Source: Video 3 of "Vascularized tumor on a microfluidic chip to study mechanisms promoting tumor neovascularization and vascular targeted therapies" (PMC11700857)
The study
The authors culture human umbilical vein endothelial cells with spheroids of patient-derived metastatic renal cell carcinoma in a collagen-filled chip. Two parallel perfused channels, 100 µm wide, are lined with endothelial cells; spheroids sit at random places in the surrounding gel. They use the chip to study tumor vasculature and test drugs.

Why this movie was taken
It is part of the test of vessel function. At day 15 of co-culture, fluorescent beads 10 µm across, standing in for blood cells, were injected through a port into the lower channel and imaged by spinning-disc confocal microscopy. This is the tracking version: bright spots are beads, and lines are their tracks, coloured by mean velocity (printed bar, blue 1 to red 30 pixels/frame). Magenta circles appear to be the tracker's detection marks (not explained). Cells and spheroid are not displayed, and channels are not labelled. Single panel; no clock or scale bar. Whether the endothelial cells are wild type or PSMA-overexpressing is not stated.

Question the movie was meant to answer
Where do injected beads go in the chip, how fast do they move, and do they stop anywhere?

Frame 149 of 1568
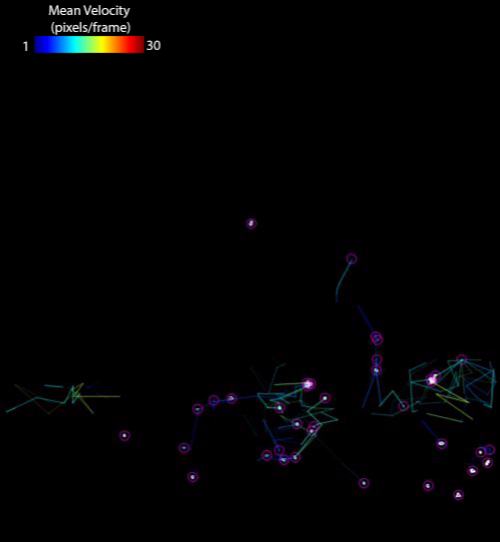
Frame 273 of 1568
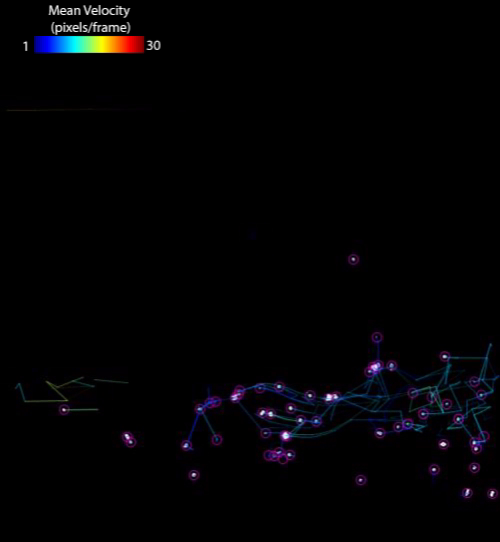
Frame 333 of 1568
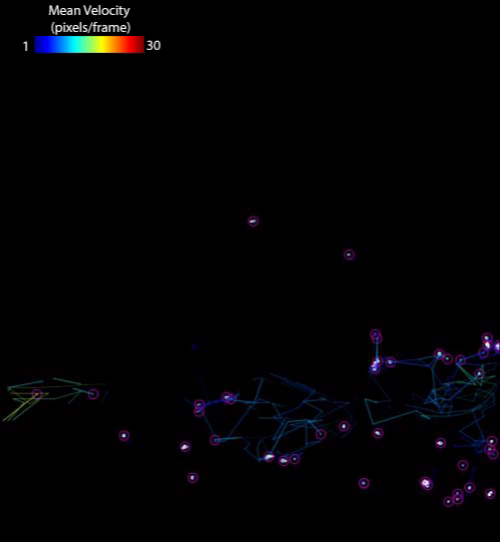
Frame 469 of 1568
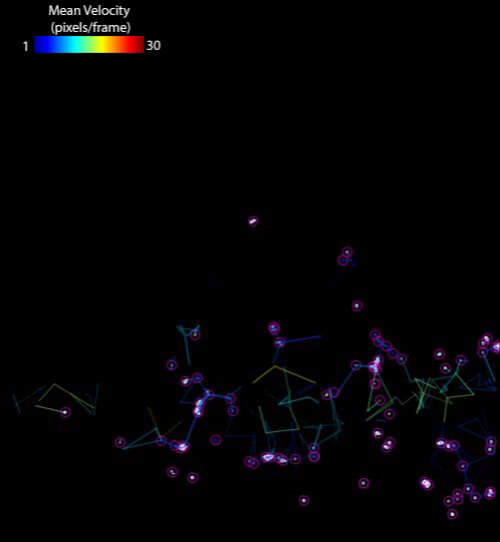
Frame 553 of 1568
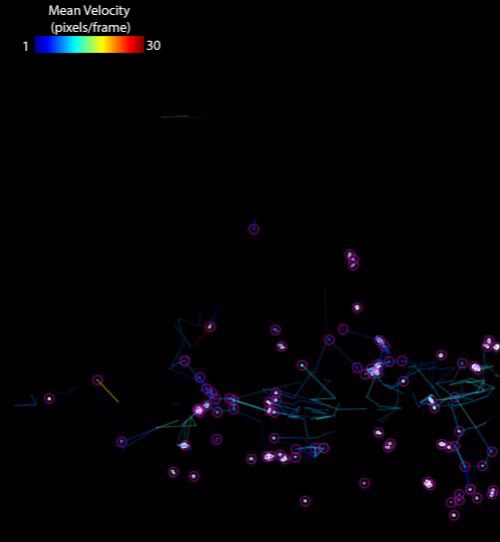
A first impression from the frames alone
The injected lumen seems much wider than its nominal 100 µm beside the tumour. Beads in the opposite channel stay within a narrow strip, roughly 80 µm by the notes' scale, which fits a 100 µm channel; the injected channel's visible downstream end is similarly narrow. Upstream and beside the spheroid, moving beads and the two held edge rows span about three times that strip or more. The smooth parallel tracks of frames 245-289 alone cover roughly 200 µm, so the width is not only held beads or false links. Tracks are often faster in the narrow downstream end than in the broad part, as continuity would predict if the flow path widens. I infer either a dilated channel, from remodelling or collagen loss near a tumour that probably secretes angiogenic factors, or a plexus of parallel vessels that looks like one band. Either would slow flow, lower wall shear and favour bead retention beside the tumour. The background does not mention local widening.

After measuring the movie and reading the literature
Bead band misleads; the whole channel is wider
In the one chip filmed, beads spread much more widely upstream of and within the tumor than downstream, but images of the vessel walls show the injected channel is about 1.3 to 1.6 times wider than its neighbour on both sides of the tumor, not narrow downstream as the beads suggest.

The first reader saw beads run in a broad band through the injected channel and in narrow strips downstream and in the opposite channel, and inferred a lumen dilated beside the tumor. The bead pattern is real. Raw bead pixels from Video 2, the same acquisition, counting only brief visits, span 168 px on the upstream side and 173 px within the spheroid, against 63 px downstream and 48 px in the upper channel. Tracking errors and held beads do not produce it. It is one chip, one acquisition and one plane.

But the bead band is not the vessel. Video 1 shows the walls. The downstream lumen is 134 px wide and the upstream lumen 162 px; the upper channel is about 100 px. Beads fill the lumen upstream, where moving beads stop at the walls, but only the central half downstream and in the upper channel. The spheroid lies across the channel and beads came from the right, through the outlet port. I infer that the narrow strip is the stream leaving an obstructed segment; settling and the optical section were not tested.

The inference is partly right: the injected channel is wider than its neighbour. Printed images of what appears to be the same chip show both equal at day 5; by day 15 the lower is about 1.4-1.6 times its day 5 width and the upper at most about 12% wider. The widening continues about 1.2 mm beyond the spheroid, so it is not a local bulge.

Whether the tumor causes it is open. For a general culture effect: in the one chip without a visible spheroid the outflow half of the lower channel also widened, about 55 to 73 px. Against: its inflow half stayed at 43-45 px, whereas the inflow side of the tumor chip widened by half. These are readings by eye from one chip each. Walls inside the spheroid cannot be traced, and Fig. S2B, another control, was not opened.

Absolute numbers need care. The movie bar gives a field of 1.76 mm, the figure bars about 1.0 mm for the same picture. The 10 um beads measure 6-7 px, which supports the movie bar; then no channel here is 100 um. The figure bars would fit the stated 100 um for the upper channel, so the authors would have to settle it.

Tracks are bluer, hence slower, in the broad part, but held beads bias this, and central streaming would also explain it. The passages I read do not report widening, though the figures display it. The residue is modest: bead tracks should not be read as lumen width, this parent channel widened in culture, and the scale bars deserve checking.

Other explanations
A. Dilation confined to the tumor's side (first reader's lead idea): about 12%. For: the right side next to the spheroid is widest (162 against 134 px), and chamber beads reach slightly past the wall line. Against: lower-left is widened to the ROI edge; the chamber band (173 px) is close to the neighbouring wall width (162 px).

A2. Tumor-driven widening spread along the whole channel: about 20%. For: inflow-side widening in the tumor chip (52 to 77 px) but not in the no-spheroid chip (43-45 px). Against: outflow widening occurs without a visible spheroid; no widening of the upper channel near its own spheroid; n = 1 each.

B. Plexus of parallel vessels mimicking one band: about 5% at lower-right, about 30% as a contributor inside the spheroid. For: parallel streams in the chamber, held clusters in sprouts below the wall. Against: at lower-right moving-bead edges (775, 943 px) coincide with the walls (778, 940 px).

C. Artefact of links or held beads: about 3%. Against: band persists in raw bead pixels at <2% occupancy.

D. Wider by design: about 3%. Against: both channels equal at day 5.

E. Settling or optical section alone: can explain narrow strips, not wall widths. Untested.

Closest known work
Nearest that I opened, apart from the source: PMC7677310. Same: HUVEC-lined, needle-cast perfused channel beside tumor spheroids, judged on lumen integrity. Differs: reports channel collapse in Matrigel-rich gel and intact lumens in collagen; no widening in the passages read. What is left beyond it: a ratio measured in one chip showing the parent channel widening while its companion changes little.

PMC11700857 (source, opened): images show the widening; passages read do not report it.

Not opened, leads only: PMC9741423 'Exploring Endothelial Expansion on a Chip' (HUVEC-seeded cylindrical microvessels; title and opening only) may already describe such expansion; PMC8044977 (sprout diameter); PMC6102203 (about 100 um microvessel on a chip).

Five short searches found no paper quantifying parent-channel widening beside a renal carcinoma spheroid; that is not proof of absence.

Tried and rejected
Tracker artefact and held-bead inflation: rejected with raw bead pixels and an occupancy filter. Narrow downstream lumen: rejected by wall positions. Figure scale bars as ruler: set aside because of bead size. Videos 4 and 5 as day-5 width controls: no walls visible. First occupancy script failed on memory and was rerun. Track colour as a test of continuity: judged too biased. Literature search found no direct match. My own first claim that widening is simply a channel-wide change of culture was narrowed, because the inflow half of the no-spheroid chip did not widen.

